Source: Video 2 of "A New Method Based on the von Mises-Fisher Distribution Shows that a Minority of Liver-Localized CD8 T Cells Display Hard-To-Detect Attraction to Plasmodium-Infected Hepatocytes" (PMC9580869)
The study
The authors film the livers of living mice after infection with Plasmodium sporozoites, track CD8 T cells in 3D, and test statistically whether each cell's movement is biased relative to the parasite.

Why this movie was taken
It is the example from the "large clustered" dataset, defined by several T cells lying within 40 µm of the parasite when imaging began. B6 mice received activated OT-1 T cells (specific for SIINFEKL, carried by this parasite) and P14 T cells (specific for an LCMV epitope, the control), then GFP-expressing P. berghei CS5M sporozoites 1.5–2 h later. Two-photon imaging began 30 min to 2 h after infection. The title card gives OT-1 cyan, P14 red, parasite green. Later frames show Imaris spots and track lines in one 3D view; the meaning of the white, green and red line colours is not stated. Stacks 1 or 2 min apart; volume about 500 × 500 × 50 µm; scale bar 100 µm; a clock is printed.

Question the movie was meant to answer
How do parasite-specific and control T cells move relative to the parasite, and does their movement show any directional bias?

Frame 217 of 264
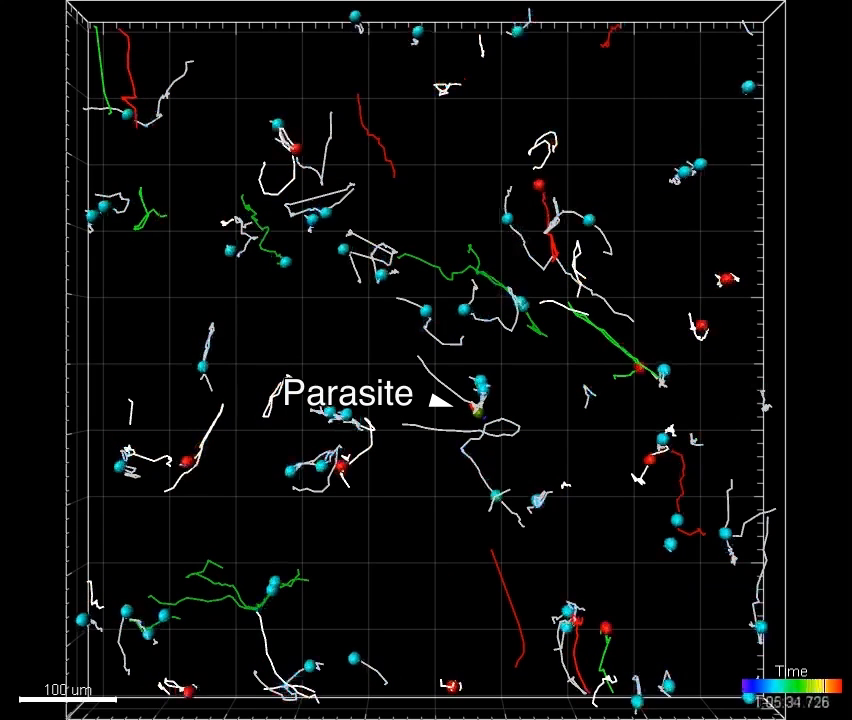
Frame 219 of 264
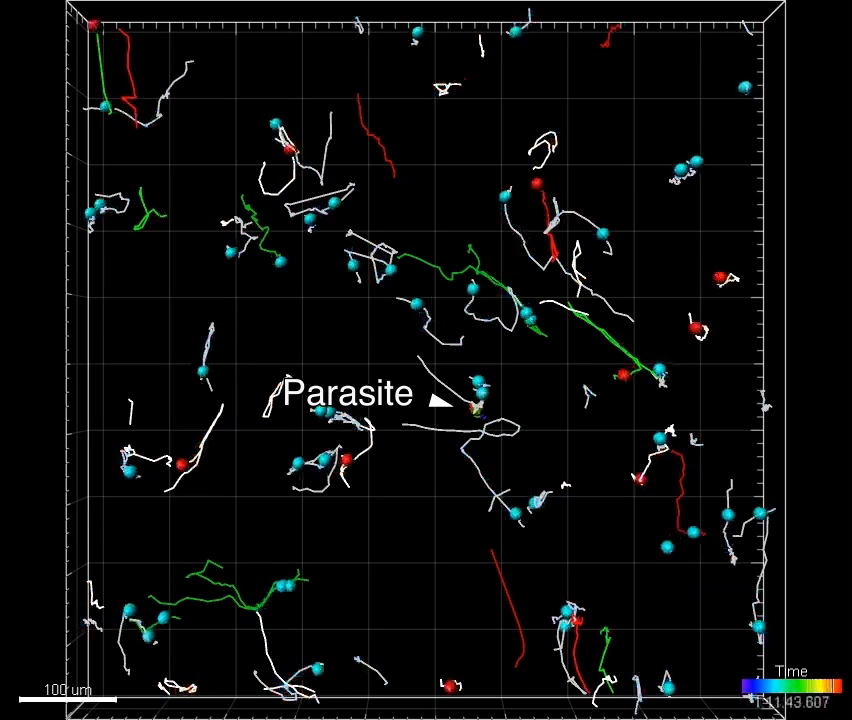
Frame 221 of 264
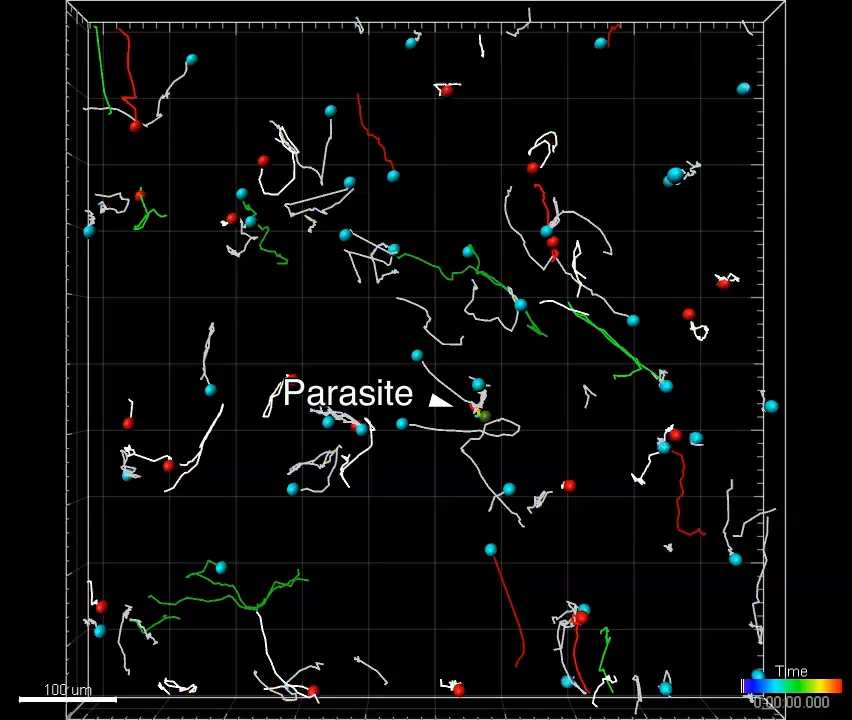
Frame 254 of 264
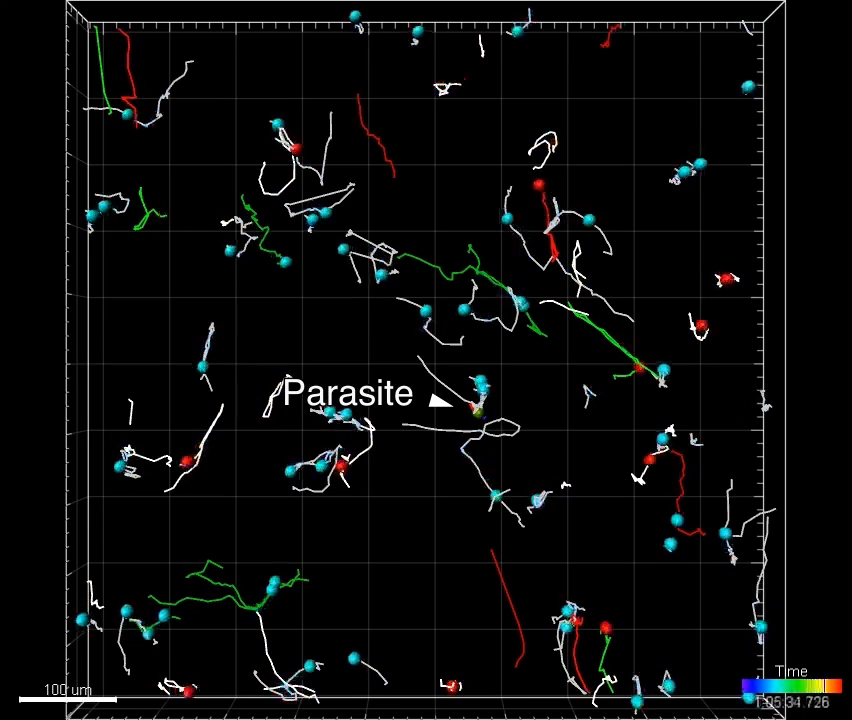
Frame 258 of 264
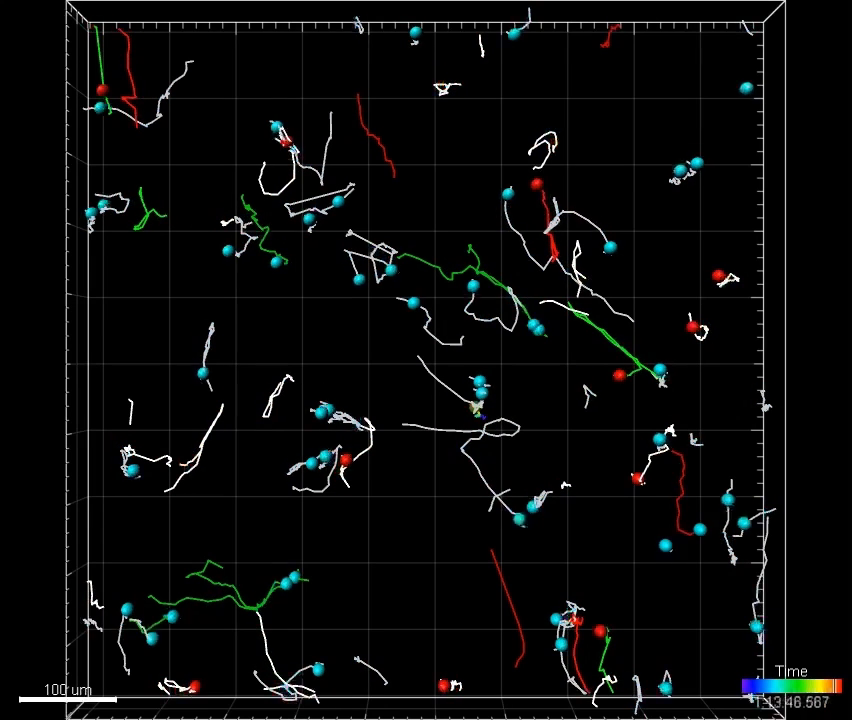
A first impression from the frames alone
Resident OT-1 cell visits the parasite, then appears to return to its starting site, and the newcomer ends there too. Seen: the resident OT-1 spot starts about 30-35 µm from the parasite spot and moves close to it by 12 min. By 43 min a pair of spots sits at almost the same place where the resident began, and it stays there to about 74 min. The newcomer, which arrived along a different path, ends at that site as well. The preferred position is therefore offset from the parasite by roughly one hepatocyte width, and both cells shift there in the same interval (about 30-43 min). Inference: the holding site may be a sinusoid pocket beside the infected cell, a neighbouring hepatocyte or Kupffer cell presenting SIINFEKL (for instance after sporozoite traversal), or OT-1 to OT-1 adhesion. The parasite spot drifts only about as much as the fixed bodies, so parasite movement does not explain the offset. Cell identities could have swapped between time points.

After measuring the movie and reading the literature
Two T cells hover beside a malaria parasite
In one movie of a living mouse liver, one parasite-specific T cell appears in a flat view to approach a malaria parasite and then move back beside a second T cell, but hidden depth, tissue drift and a doubtful scale bar mean that an exact return to one special site is not established.

The needed test, drift-corrected 3D distance, could not be run: the movie is one fixed projection and the Imaris files were not available. What follows concerns one resident cell, one newcomer and one passer-by in one movie.

Seen in projection: the resident spot starts 33 px from the parasite spot, comes to 10 px at 12-14 min, and from 39-43 min two spots sit at 27-32 and 19-23 px until the end. Of three OT-1 cells that came close, two stayed and one left. The parasite spot moves too little to cause this.

Several measurements speak against an exact return to a preferred site one hepatocyte away. Tissue drifts up by about 8-12 px, so the pair ends somewhat nearer the parasite in the tissue than the resident began. The printed bar conflicts with a 500 um box; the box scale makes the offset about 24 um at first and 14-21 um at the end, and places the parasite where Figure S2 has it. The cell edge is closer than the spot: 12-17 px late, and 3-9 px at 23-43 min. The late 'pair' is one merged body no larger than a single cell, and the resident almost disappears at 4-6 min, so identity rests on the authors' corrected tracks. Finally, 4 of 31 mobile OT-1 tracks go out and back, three of them far from the parasite.

Depth is inferred. Parasite coordinates, track shapes and close-cell counts suggest that this is the 'first contact' experiment of Figures S2, S9Aii and 3, in spite of its 'large clustered' caption, a slightly different number of time points and a brief dip to one cell in S9Aii. If so, the resident began beyond 40 um and ended within it, and a rough projection puts the pair some 20-25 um above the parasite, with even the 'visit' 15-20 um above it.

In Video1 an OT-1 pair also stands off, 13-22 um by centre and 5-11 um by edge, but no visit and return was seen.

The cause is untested. I favour lingering and to-and-fro movement in a confined space. A fixed red body closes to 2-5 px from the pair after 39 min, but it was already 8-9 px away earlier and chance proximity was not tested. The source paper, nearest to this, reports arrivals and one departure; clustering within 40 um and standing off are also known. What is left is the held position and one cell's path.

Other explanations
(a) Tracking or identity error, one body carrying two spots, or a swap at about 29-41 min: the merged body is no larger than one cell, and gap filling plus manual correction were used. Against: the newcomer is a separate bright body before merging and the authors' close-cell plot ends at two cells, if it is this movie. About 20%. (b) A neighbouring antigen-presenting cell: a fixed red body near (495,390), with no P14 spot drawn there, lies beside the pair; gap 15-17 px at 2-6 min, 5-11 px by 23-37 min, 2-5 px from 39 min. Against: at 0 and 8-12 min the gap was already 8-9 px, contact is only in projection, red bleed and chance proximity were not tested, and its identity is unknown. About 10%. (c) OT-1 to OT-1 adhesion: they stay together, and an OT-1 pair also occurs in Video1; a shared narrow space would look the same. About 10%. (d) Parasite movement or drift: too small (5-12 px) to make the 23 px excursion, but enough to make the end look like an exact return. About 5%.

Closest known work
PMC9580869 (source, opened in parts) is nearest: apparently the same event, as arrivals, one departure and two cells remaining within 40 um. Left over: where the cells stay, and the out-and-back path of 1 cell. PMC6764016 (opened, passages): clusters defined within 40 um, with entry and exit, and cells that come near and leave; no return path in the passages read. PMC3743839 (opened, passages): none of 197 adoptively transferred CD8 T cells touched liver stages, a few arrested nearby, and recognition on Kupffer cells is suggested; but those cells were mostly immobile and the parasite and timing differ. PMC4445044 and PMC5318841: seen in search results only. Seven searches listed no paper on return to a site beside a liver stage; this is not proof of absence.

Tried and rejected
Misregistration of spots and fluorescence: rejected, 1-2 px. A distinct green parasite peak in the raw view: not found, and the two arrows point about 16 px apart, so every distance rests on the authors' parasite spot. Parasite movement as cause of the offset: rejected. Return as special to the parasite: not supported; that test was not drift-corrected and merges of touching spots can break or swap tracks. Reading these cells from Figure 1Bii: rejected. The spot detector misses one of two touching spots in several frames. Not run: chance level of cyan-red proximity, and 3D tracks.

